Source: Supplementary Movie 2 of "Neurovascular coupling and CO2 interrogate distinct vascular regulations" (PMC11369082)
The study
The authors image blood vessels in the barrel cortex of head-fixed mice sedated with dexmedetomidine, through a chronic cranial window, and ask how inhaled CO2 and whisker stimulation each act on vessels and whether CO2 produced by neurons takes part in neurovascular coupling.

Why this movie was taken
It follows one pial arteriole by two-photon microscopy during a prolonged hypercapnic stimulation (10% CO2, given as 10 min for this movie). Green is AF488-dextran, a dye insensitive to pH, injected into the blood and filling the vessel. The arterial wall and the tissue (bottom right) also appear green; a thin green layer next to the wall is the autofluorescent basal lamina. The dark band between wall and tissue is the perivascular space. The focal plane was set before stimulation where the vessel was widest. Single panel. Scale bar 10 µm. The frame interval, the time of CO2 onset and the mouse genotype are not stated.

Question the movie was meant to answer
Do the vessel and the space beside it change during prolonged CO2 inhalation, and can any change be told apart from a shift in focus?

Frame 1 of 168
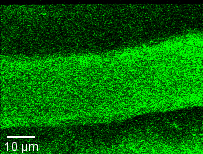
A pial arteriole on the cortical surface carries blood toward the barrel cortex, and its tone helps set how much flow reaches the penetrating arterioles below. Plasma labelled with AF488-dextran fills the lumen. Around it lie endothelium, a basal lamina and circumferential smooth muscle, and beyond the wall a fluid-filled perivascular space separates the vessel from the tissue. Smooth muscle normally holds the arteriole partly constricted. From other work, inhaled CO2 crosses into the wall and tissue and acidifies them, which relaxes the muscle; K+ channels take part in newborn pigs (PMC4246596), while a role for nitric oxide is disputed (PMC7930328). The experiment asks whether 10% CO2 widens this vessel, whether the widening lasts, and what happens to the space beside it. AF488 ignores pH, so acidification itself should not alter the dye signal.

The arteriole looks patent and perfused, with dextran filling a column about 25 µm across, wall signal included; lumen, wall and basal lamina cannot be separated cleanly here. On the tissue side, a dark perivascular space about 7-11 µm wide separates the vessel from the parenchyma at and beyond the bend. This is probably the resting state, but CO2 onset is unmarked, and one frame cannot reveal tone. Both vessel edges are visible, giving a reference for later dilation or focus drift.

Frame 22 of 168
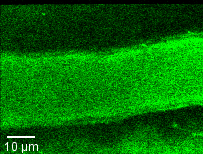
The arteriole holds a nearly steady tone, with no general dilation yet. Its outer width stays near 25-26 µm at and beyond the bend, so the smooth muscle is probably still near its resting balance, either because CO2 has not arrived or because its effect is still too small to see; onset is unmarked. Before the bend, the wall facing away from the tissue creeps steadily outward by about 1 µm while the opposite wall hardly moves. Such a local, gradual change could be slow spontaneous loss of tone or a slight shift of that part of the vessel.

The wall is now easier to resolve than before: along the tissue-facing side, a thin outer layer, probably the autofluorescent basal lamina, is separated from the dextran-filled lumen by a narrow darker strip that is probably smooth muscle. The lower noise, from blending of neighbouring frames, helps reveal this, so it need not mean that the wall has thickened.

The perivascular space keeps its width, and a small bright structure within it and the facing parenchyma stay in place. These landmarks argue against a large focus shift, though not a slight one.

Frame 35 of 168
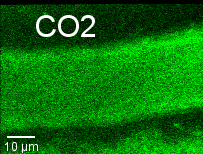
The arteriole has begun to dilate under CO2: the label appears at frame 27, so frames up to then are baseline. The outer width grows gradually from about 25-26 to 28-29 µm, nearly all of it after the label. The smooth muscle is probably relaxing as CO2 acidifies the wall, letting blood pressure stretch the vessel; the movie does not show which pathway acts.

The two walls move apart. The wall facing away from the tissue advances by about 1.5-2.5 µm and the tissue-facing wall by about 1-2 µm, so the vessel is widening and not simply shifting sideways. The tissue edge hardly moves, and the perivascular space therefore narrows, most just beyond the bend, where it loses 1.5-2 µm of its 7-8 µm.

The thin basal lamina and the dark strip inside it have become hard to resolve. The strip could be thinning as the wall stretches, but neighbouring frames are blended, so a moving wall also looks soft, and slight defocus is possible. Because the plane was set at the widest level, defocus alone should not widen the vessel.

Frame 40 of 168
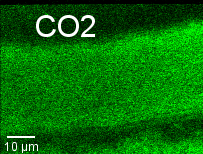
The arteriole keeps dilating, with both walls still moving apart. Its outer width rises by roughly another 4 µm, to about 32-33 µm, gradually rather than in one jump. That fits smooth muscle progressively losing tone as CO2 builds up, with blood pressure stretching the wall; no plateau is apparent yet.

The outer wall moves about 2-2.5 µm further from the parenchyma, while the tissue-facing wall advances by about 1-2 µm toward it. Continued movement in opposite directions means true widening.

The perivascular space narrows by about another micrometre but stays open. The tissue edge beyond the bend yields by perhaps half a micrometre, so the vessel is probably displacing mostly fluid and perhaps compressing tissue, although fluid movement is not visible. The small structure in the space has almost faded and both vessel edges are softer. Blending of neighbouring frames softens any wall that is moving this fast, so these signs need not mean a focus shift, although one is possible.

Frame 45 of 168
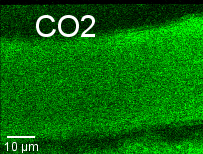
The arteriole is still dilating, with no plateau, so its smooth muscle is probably continuing to lose tone as CO2 exposure goes on. Its outer width rises by about another 4-5 µm, to roughly 36-38 µm, over 40% above baseline. The outer wall moves about 2 µm further from the parenchyma and the tissue-facing wall advances by 2-3 µm, again showing true widening rather than displacement.

The wall facing away from the tissue sharpens around frame 43, and a thin outer layer, probably basal lamina, separates again from the lumen across a fine dark strip. The wall is probably moving more slowly in these blended frames, or the plane lies closer to the vessel's widest level.

The perivascular space narrows by about 2-3 µm at the bend and farthest along, less just beyond the bend, leaving it roughly half its resting width but open. The tissue edge recedes by about half to one micrometre, much less than the wall advances, so most of the accommodation is probably fluid leaving the space, with some tissue compression; fluid movement itself is not visible.

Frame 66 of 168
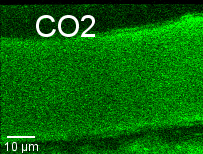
The arteriole is settling into a sustained dilated state. Its outer width gains only about 1-2 µm more, to roughly 37.5-39 µm. Most of that comes by about frames 49-52, after which both walls move only by tenths of a micrometre while CO2 continues, so dilation has slowed sharply.

The smooth muscle is probably approaching a new balance. CO2 and pH in the wall may have stopped changing, or the muscle may be almost fully relaxed, with stiffer matrix now carrying the pressure; the movie cannot separate these. There is no sign yet of tone returning.

On the side away from the tissue, the thin outer layer, probably basal lamina, stays resolved from the lumen, and the tissue-facing edge is crisper. Focus is therefore probably steady, so the slowing is unlikely to be a defocus effect.

The perivascular space stays open but is now about half or less of its resting width: near 4 µm at the bend, 3 µm just beyond it and 5-6 µm farther along. Nearly all of its remaining loss comes by about frame 52, as the wall stops advancing.

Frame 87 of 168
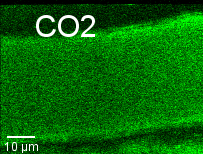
The arteriole stays strongly dilated and is still creeping wider. Its outer width gains about 1-1.5 µm, to roughly 39-40 µm, mostly after frame 73. The wall facing away from the tissue moves outward by slightly under 1 µm and the tissue-facing wall advances by about 0.5 µm. Smooth muscle tone has not returned. The slow gain could be residual relaxation or viscoelastic yielding of the stretched wall, which the movie cannot separate.

The perivascular space remains open. It loses almost another micrometre at the bend, where the tissue edge holds still, but keeps its width beyond the bend, where that edge recedes by about 0.5 µm with the advancing wall. The parenchyma there may be yielding slowly, although a bright structure in that gap fades too, so a small change of plane could contribute. The thin outer layer, probably basal lamina, is resolved around frames 80-83 and softer now, which argues against large defocus as the cause of the widening.

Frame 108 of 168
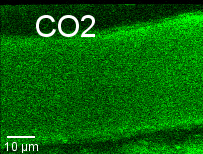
The arteriole remains strongly dilated and creeps only slightly wider as CO2 continues, with no sign that smooth muscle tone is recovering. Its outer width gains about 0.5 µm, to roughly 39.5-41 µm, between half and two-thirds above baseline. In this interval the tissue-facing wall does most of the moving: it advances about 0.5 µm toward the parenchyma, while the opposite wall hardly moves. This is close to the limit of measurement; it is probably slow widening, from residual relaxation or continued yielding of the stretched matrix, but a very small sideways shift could contribute.

The perivascular space stays open at about 3 µm around the bend and 5 µm farther along, changing by no more than about 0.3 µm. The tissue edge keeps pace with the wall to within about that amount, so the parenchyma is probably still yielding locally. The changing tissue brightness means a slight focus shift remains possible.

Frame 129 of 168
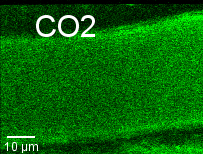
The arteriole has reached a sustained plateau of dilation, its slow creep now almost spent. Its outer width stays near 40-41 µm, and any further wall movement is about 0.3 µm or less, within the blur of the edges. Smooth muscle tone has not visibly returned despite continuing CO2, so the relaxing stimulus probably persists, with passive wall matrix limiting further stretch. The thin outer layer, probably basal lamina, is resolved again from the lumen on the side away from the tissue, which argues against defocus hiding a large change in diameter.

The perivascular space is steady too, near 3 µm around the bend and 5 µm farther along, with no clear reopening. The parenchymal edge moves by no more than about 0.4 µm, so vessel, space and tissue have probably reached a joint mechanical balance. The bright spots at the tissue edge still change, so a slightly different tissue plane remains possible.

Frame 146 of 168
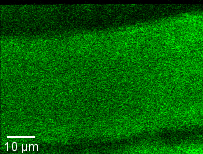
The arteriole holds its plateau until the stimulus ends: the CO2 label is last present in frame 143, when the outer width is still about 40-41 µm. The smooth muscle therefore stayed relaxed throughout the labelled exposure, with no visible return of tone. By frame 146 both walls have started to move inward, each by less than 1 µm, and the width has slipped by about 1 µm, to 39-40 µm. Tone is probably beginning to return as breathing and blood flow wash out CO2 and wall and tissue pH recover, but this movie measures neither. Neighbouring frames are blended, so the exact moment when narrowing starts is uncertain by several frames.

The perivascular space widens by up to about 1 µm beyond the bend, where the tissue-facing wall retreats while the tissue edge moves little; at the bend it does not clearly change. The bright wall rim softens, as expected when blended frames contain different wall positions, although slight defocus could contribute.

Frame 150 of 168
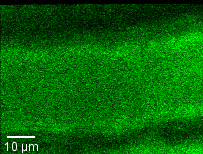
The arteriole is now constricting: its smooth muscle is probably regaining tone as CO2 is washed out and wall and tissue pH recover, although pH is not measured here. The outer width falls from about 39-40 to roughly 32-35 µm, losing about half of the dilation in a few frames, whereas dilation took about twenty to develop. The reversal shows that most of the stretch was not lasting wall yielding. Active contraction probably drives it, with elastic recoil helping; a fall in blood pressure could also contribute.

Both walls move inward: the tissue-facing wall by about 2-2.5 µm, the opposite wall by 3-6 µm, most beyond the bend. A faint band lingers where that outer wall was, as the old wall position fades while the new one brightens. Neighbouring frames are blended, and this cross-fade fits a rapid jump of the wall or a pause in recording, so the true speed is not resolved and the width here is approximate.

The perivascular space widens by about 2-2.5 µm beside the retreating wall while the tissue edge hardly moves, so fluid probably refills it. A focus shift could also narrow the vessel and widen the space, but the steady tissue edge argues against it as the sole cause.

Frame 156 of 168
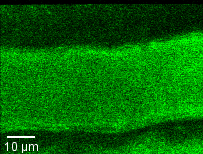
The arteriole is now settling in a partly constricted state, having regained most but not all of its resting tone. Its outer width is about 30 µm, against 40-41 µm at the plateau and 25-26 µm at rest, so roughly a third of the dilation remains. Smooth muscle is probably still partly relaxed, from CO2 not yet cleared or slow recovery of the stretched wall; the movie cannot separate these.

The faint band outside the wall fades almost in place by about frame 153, while the sharper edge inside it scarcely moves. It was therefore probably carry-over from blended earlier frames, so the main narrowing was essentially complete by then.

On the tissue-facing side, the thin layer, probably basal lamina, separates again from the lumen across a narrow dark strip, consistent with muscle thickening as the wall shortens, though the sharper image contributes. The perivascular space stays open at about 5 µm around the bend and 8 µm farther along, still short of its resting width. Beyond the bend the tissue edge moves back toward the vessel by about 1 µm, so the displaced parenchyma is probably recoiling.

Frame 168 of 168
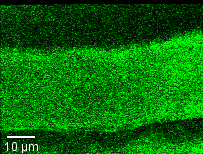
The arteriole holds its partly constricted state to the end, so recovery has slowed sharply or paused short of the resting width. Its outer width stays near 29.5-30 µm, still about 4 µm above baseline; any further inward movement of the walls is about 0.5 µm or less, within the edge blur. Most tone has therefore returned, but the smooth muscle probably remains slightly relaxed, from residual CO2, a slow-resetting pathway or incomplete recoil of the stretched wall. Without a longer recording, a lasting shift in tone cannot be excluded.

The perivascular space remains open without visible further refilling. Just beyond the bend the tissue edge comes back by up to another micrometre, trimming the space slightly as the parenchyma probably keeps recoiling; elsewhere it holds still. The growing grain reflects less frame averaging at the end, not a dye or vessel change, and it limits reading of the muscle strip.

Across the movie, opposite wall movements and their reversal indicate real, largely reversible dilation beside a perivascular space that shrinks and partly reopens. Focus shifts limit fine measurement but cannot readily explain the whole sequence.

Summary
A pial arteriole sets blood flow to the cortex below through the tone of its circumferential smooth muscle. At rest (frames 1-26), tone held its outer width near 25-26 µm. After the CO2 label appeared (frame 27), the arteriole dilated to about 32-33 µm by frame 40 and 37-39 µm by frame 52. It then crept to 40-41 µm by about frame 108-129 and held there until the label went (last in frame 143). The muscle probably relaxed as CO2 acidified the wall, and blood pressure stretched the vessel until passive matrix limited it; neither pH nor pathway is shown. The vessel began to narrow by frame 146, passed its main constriction around frames 148-150, and held at 29.5-30 µm to frame 168. The perivascular space lost more than half its width during dilation and partly reopened afterwards, implying fluid movement that was not seen. If the label spans the full 10 min at even intervals, each frame is about 5 s. Each frame blends several neighbours, so timing is uncertain by a few frames, and recording gaps are possible.

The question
Yes for the vessel: it dilates by over half (55-60%) during CO2, holds without visible escape, and mostly reverses (frames 1, 40, 87, 143, 168). The two walls move apart, then together. Yes also for the space on the tissue side: it falls from about 8 to 3 µm at the bend, 7 to 2.5 µm just beyond it and 11 to 5 µm farther along (frames 22, 129), without closing there. It then reopens to about 5, 4 and 8 µm. Moving away from the widest plane should narrow the vessel and enlarge the space, the opposite of what happens during CO2, so a focus shift cannot explain the main change. In other mice, two-photon imaging also found that periarterial spaces shrink as arteries dilate in hypercapnia (PMC12927245). The focus argument is weaker for the recovery, where narrowing of the vessel and widening of the space are what a focus shift could also give. The diffuse tissue edge and fading landmarks limit changes below about 1 µm, and one plane in one vessel cannot give the volume of the space.

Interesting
First, recovery is incomplete and uneven. By frame 168 the wall facing away from the tissue is back at baseline at and beyond the bend, but the tissue-facing wall there remains about 4 µm nearer the parenchyma; before the bend, the residual is more evenly shared between the two walls. The vessel may have straightened or shifted slightly within its space. I am moderately sure of the positions and unsure of the cause. Longer z-stacks with fixed tissue landmarks would test it.

Second, dilation has a fast phase and a slow creep (frames 52-108), and the return looks faster than the dilation. The creep could be residual relaxation or viscoelastic yielding. The phases are fairly clear, the cause is not, and a recording gap could exaggerate the speed of the return. Smooth muscle calcium imaging alongside diameter, without gaps, would separate them.

Third, the tissue edge recedes by about 1-2.5 µm as the wall advances by 7-8 µm, and returns part of the way after CO2. Parenchyma may therefore absorb part of the expansion, while fluid leaving the space absorbs most. Simulations of penetrating arterioles likewise predict marked fluid exchange with the subarachnoid space when an arteriole dilates in compliant tissue (PMC7441569). Confidence is moderate. Labelling astrocyte endfeet and the perivascular fluid in volumes would test it.

Fourth, the dye signal in the lumen dims by about a quarter to a third as the vessel dilates and mostly recovers with constriction. Recovery rules out simple bleaching, and AF488 ignores pH. More red cells in or above the imaged plane, or a small change of plane within the vessel, could explain it; I am sure of the dimming and unsure of the cause. Imaging red-cell flux beside the dye would help.

